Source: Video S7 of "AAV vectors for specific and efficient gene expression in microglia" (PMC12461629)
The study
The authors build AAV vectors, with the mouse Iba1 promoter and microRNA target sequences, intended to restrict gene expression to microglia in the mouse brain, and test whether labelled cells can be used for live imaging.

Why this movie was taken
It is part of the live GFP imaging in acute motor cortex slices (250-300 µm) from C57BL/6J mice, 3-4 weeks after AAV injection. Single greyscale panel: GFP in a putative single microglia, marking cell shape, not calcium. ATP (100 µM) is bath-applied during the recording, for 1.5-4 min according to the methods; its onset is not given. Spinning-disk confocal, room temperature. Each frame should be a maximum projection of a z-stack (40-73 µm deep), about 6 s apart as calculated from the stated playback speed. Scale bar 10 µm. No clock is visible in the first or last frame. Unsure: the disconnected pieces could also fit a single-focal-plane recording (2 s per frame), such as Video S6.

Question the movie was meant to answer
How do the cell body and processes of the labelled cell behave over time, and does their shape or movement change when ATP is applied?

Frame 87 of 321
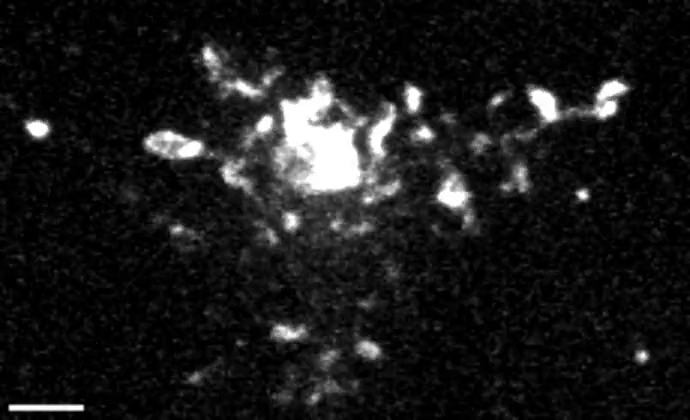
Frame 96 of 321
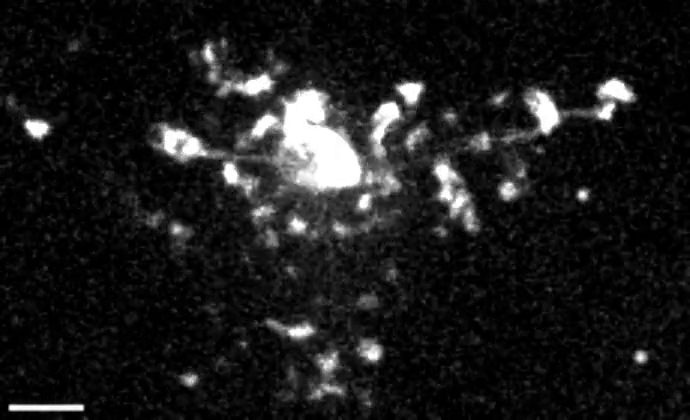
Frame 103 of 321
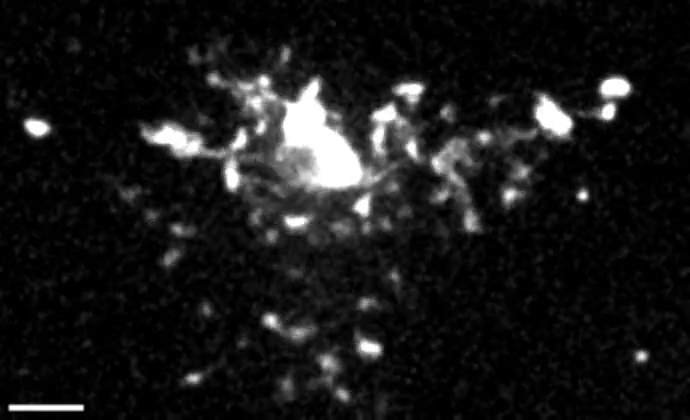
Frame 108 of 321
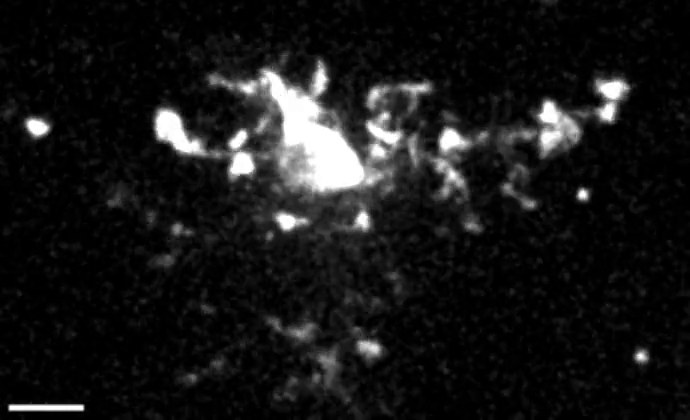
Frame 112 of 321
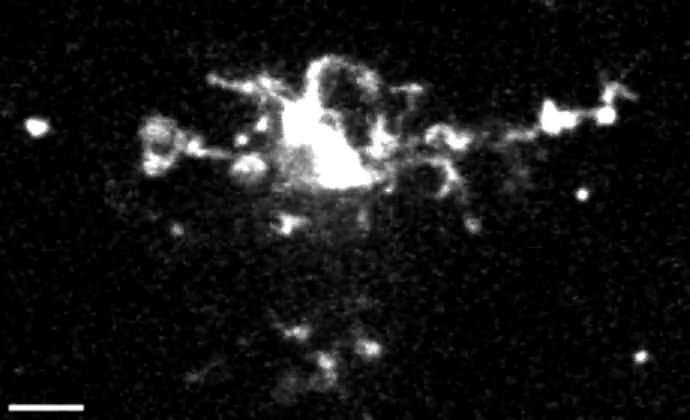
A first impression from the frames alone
Strongest remodelling comes after the ATP label has gone, as a second surge. Seen: protrusion begins near frame 57, the body smooths around frames 92-96, and a second, stronger surge follows at about frames 101-112 (spike, thick arm, arch, ring), after the label ends at frame 85. The notes measured nearly three times the pre-ATP outline change here. Both the first onset and the surge lag a label edge by about 16 frames. Known: ATP is degraded to ADP and adenosine, and microglia sense these through different receptors. Inference: the cell may respond to falling ATP or to its products (an 'off' response). The simpler alternative is slow wash-in and wash-out, so that tissue ATP peaks after the label ends. The lull between the two phases is harder to explain by a single slow concentration rise.

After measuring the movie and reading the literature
Brain immune cells move most after ATP stops
In three of three whole-cell recordings of microglia briefly bathed in ATP, overall reshaping peaked about one to two and a half minutes after the ATP label ended; whether the removal of ATP causes this is untested.

Microglia are expected to respond when ATP arrives. In 3 of 3 whole-cell ATP movies of this paper, overall reshaping is fastest after the ATP label has gone. Why is untested: there is no dye, sensor, drug or vehicle switch, and these files cannot supply one.

In this movie the label spans frames 40-85. Outline change steps up at 56-57, holds a plateau, steps up again at 102-105 and peaks at 107-111, at 1.5 to 4 times the pre-ATP level depending on threshold, 3-5 SD above the plateau. A spike, arch and terminal ring are seen then. Fixed spots do not move and no frame repeats. The observation stands, with limits. There is no whole-cell lull, only local dips. The surge clearly exceeds the ATP plateau in 1 of 4 regions tested. It is faster turnover, not greater outgrowth: area peaked near frame 77.

S9, with the same label, surges from 105-107, modestly; S8, whose label ends ten frames sooner, surges from 87-88. S8 parts are not synchronous, and its most stringent thresholds blur the effect. Single-plane S1 and S6 show late protrusions, but one in S1 begins at or before label end and S6 stays active for minutes, so I do not count them.

During ATP the cell breaks up into blunt, seemingly detached blobs. Their number stays high past the label's end and then falls in 3 of 3, during the surge in S7 and S8 but after it in S9. I infer that the surge belongs to leaving the ATP state, at even odds. A second phase at fixed delay survives: first-rise-to-surge intervals are 44-52 frames, and S8's is only 2-8 frames shorter with a pulse 10 shorter. So does late-peaking tissue ATP, since the first response itself lags the label by about 100 s.

The legends for S7-S9 already say 'extension and subsequent increased motility'. The paper does not measure it or link it to ATP removal; Fig S5B samples too coarsely and Fig 6 shows calcium. A review I opened describes the related switch: ATP through P2Y12 removes filopodia and makes bulbous tips, cAMP favours filopodia. Return to rest is therefore expected; what is left as new is the measured overshoot in motion on the way. The primary papers behind that review were not available to me and may report it. I rate it a new case of a known kind.

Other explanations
(1) Fixed-delay second phase of the ATP programme, independent of pulse end: 0.25. For: intervals of 44-52 frames from first rise in 3 of 3 z-stacks. Against: S1 has late spikes only about 115 s after calcium onset versus about 260-310 s in the z-stacks, but that is one saturated calcium movie. (2) Slow exchange, so tissue ATP peaks after the label ends: 0.20. For: first response lags the label by about 100 s in S7 and S9; this too would follow pulse length; fragments keep rising for about 12 frames after the label in S7. Against: near-step first rise then a flat plateau; Fig 6A ROI 5 calcium falls about 45 s after the bar, read by eye and from another recording. (3) Flow or mechanical disturbance at the switch: 0.03; fixed spots stay put. (4) Chance bout of basal motility: 0.01 for all three together, though basal cell S5 reaches similar absolute rates. (5) Drift, splice or display artefact: <0.01.

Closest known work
Nearest opened: PMC7982483 (review, passages). It reports that Bernier et al. found ATP/P2Y12 abolishes filopodia, elongates large processes and forms bulbous tips, while raised cAMP gives more filopodia and fewer large processes; and that Dissing-Olesen et al. saw bulbous tips with ATP. Same: the blunt-tipped ATP form. Left as new: a measured peak of motion after the ATP label ends, in 3 of 3 whole-cell movies; the passages read are silent on washout. The two primary papers were not found by search and not opened, so they may contain it. PMC5380357 (opened, passages): CD39 and adenosine are needed for extension to a lesion; no ATP pulse offset. PMC4379915 (opened, passages): ATP puff followed 45 min; no offset phase in passages read. PMC5783715 (opened by keyword): recovery from high potassium, not ATP. PMC6916289, PMC10929239, PMC11208608, PMC13296839: openings seen in searches only.

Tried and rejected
All results that went against the reading: threshold-free log-correlation change is dominated by background, though it still peaks near 110. At threshold 40 the surge is only 1.5 times pre-ATP. Only 1 of 4 S7 regions clearly exceeds its ATP plateau in the surge window; the left branch peaks later, at 129.5. S8 is not synchronous: upper arm peaks at 79.5, lower right at 91.5, lower left at 103.5; its 97th-percentile curve peaks at 74.5 and its 96th-percentile surge is only 1.1 SD above plateau. S9 is modest, about 19-31% above plateau, and its left cell piece is not higher in the surge window than just before it (0.221 vs 0.232). S9 surge ratio 1.29 beats its own late maximum, 1.16, but only equals the late maximum of S7, 1.29 (S7 surge 1.52; S8 1.84 vs late 1.22). Fragment elongation gave no consistent blob-to-filament switch, so that stays a visual impression. S9 label-edge spikes in a check are label overlap, cropped and interpolated in a check. The S5 baseline test failed, movie too short.

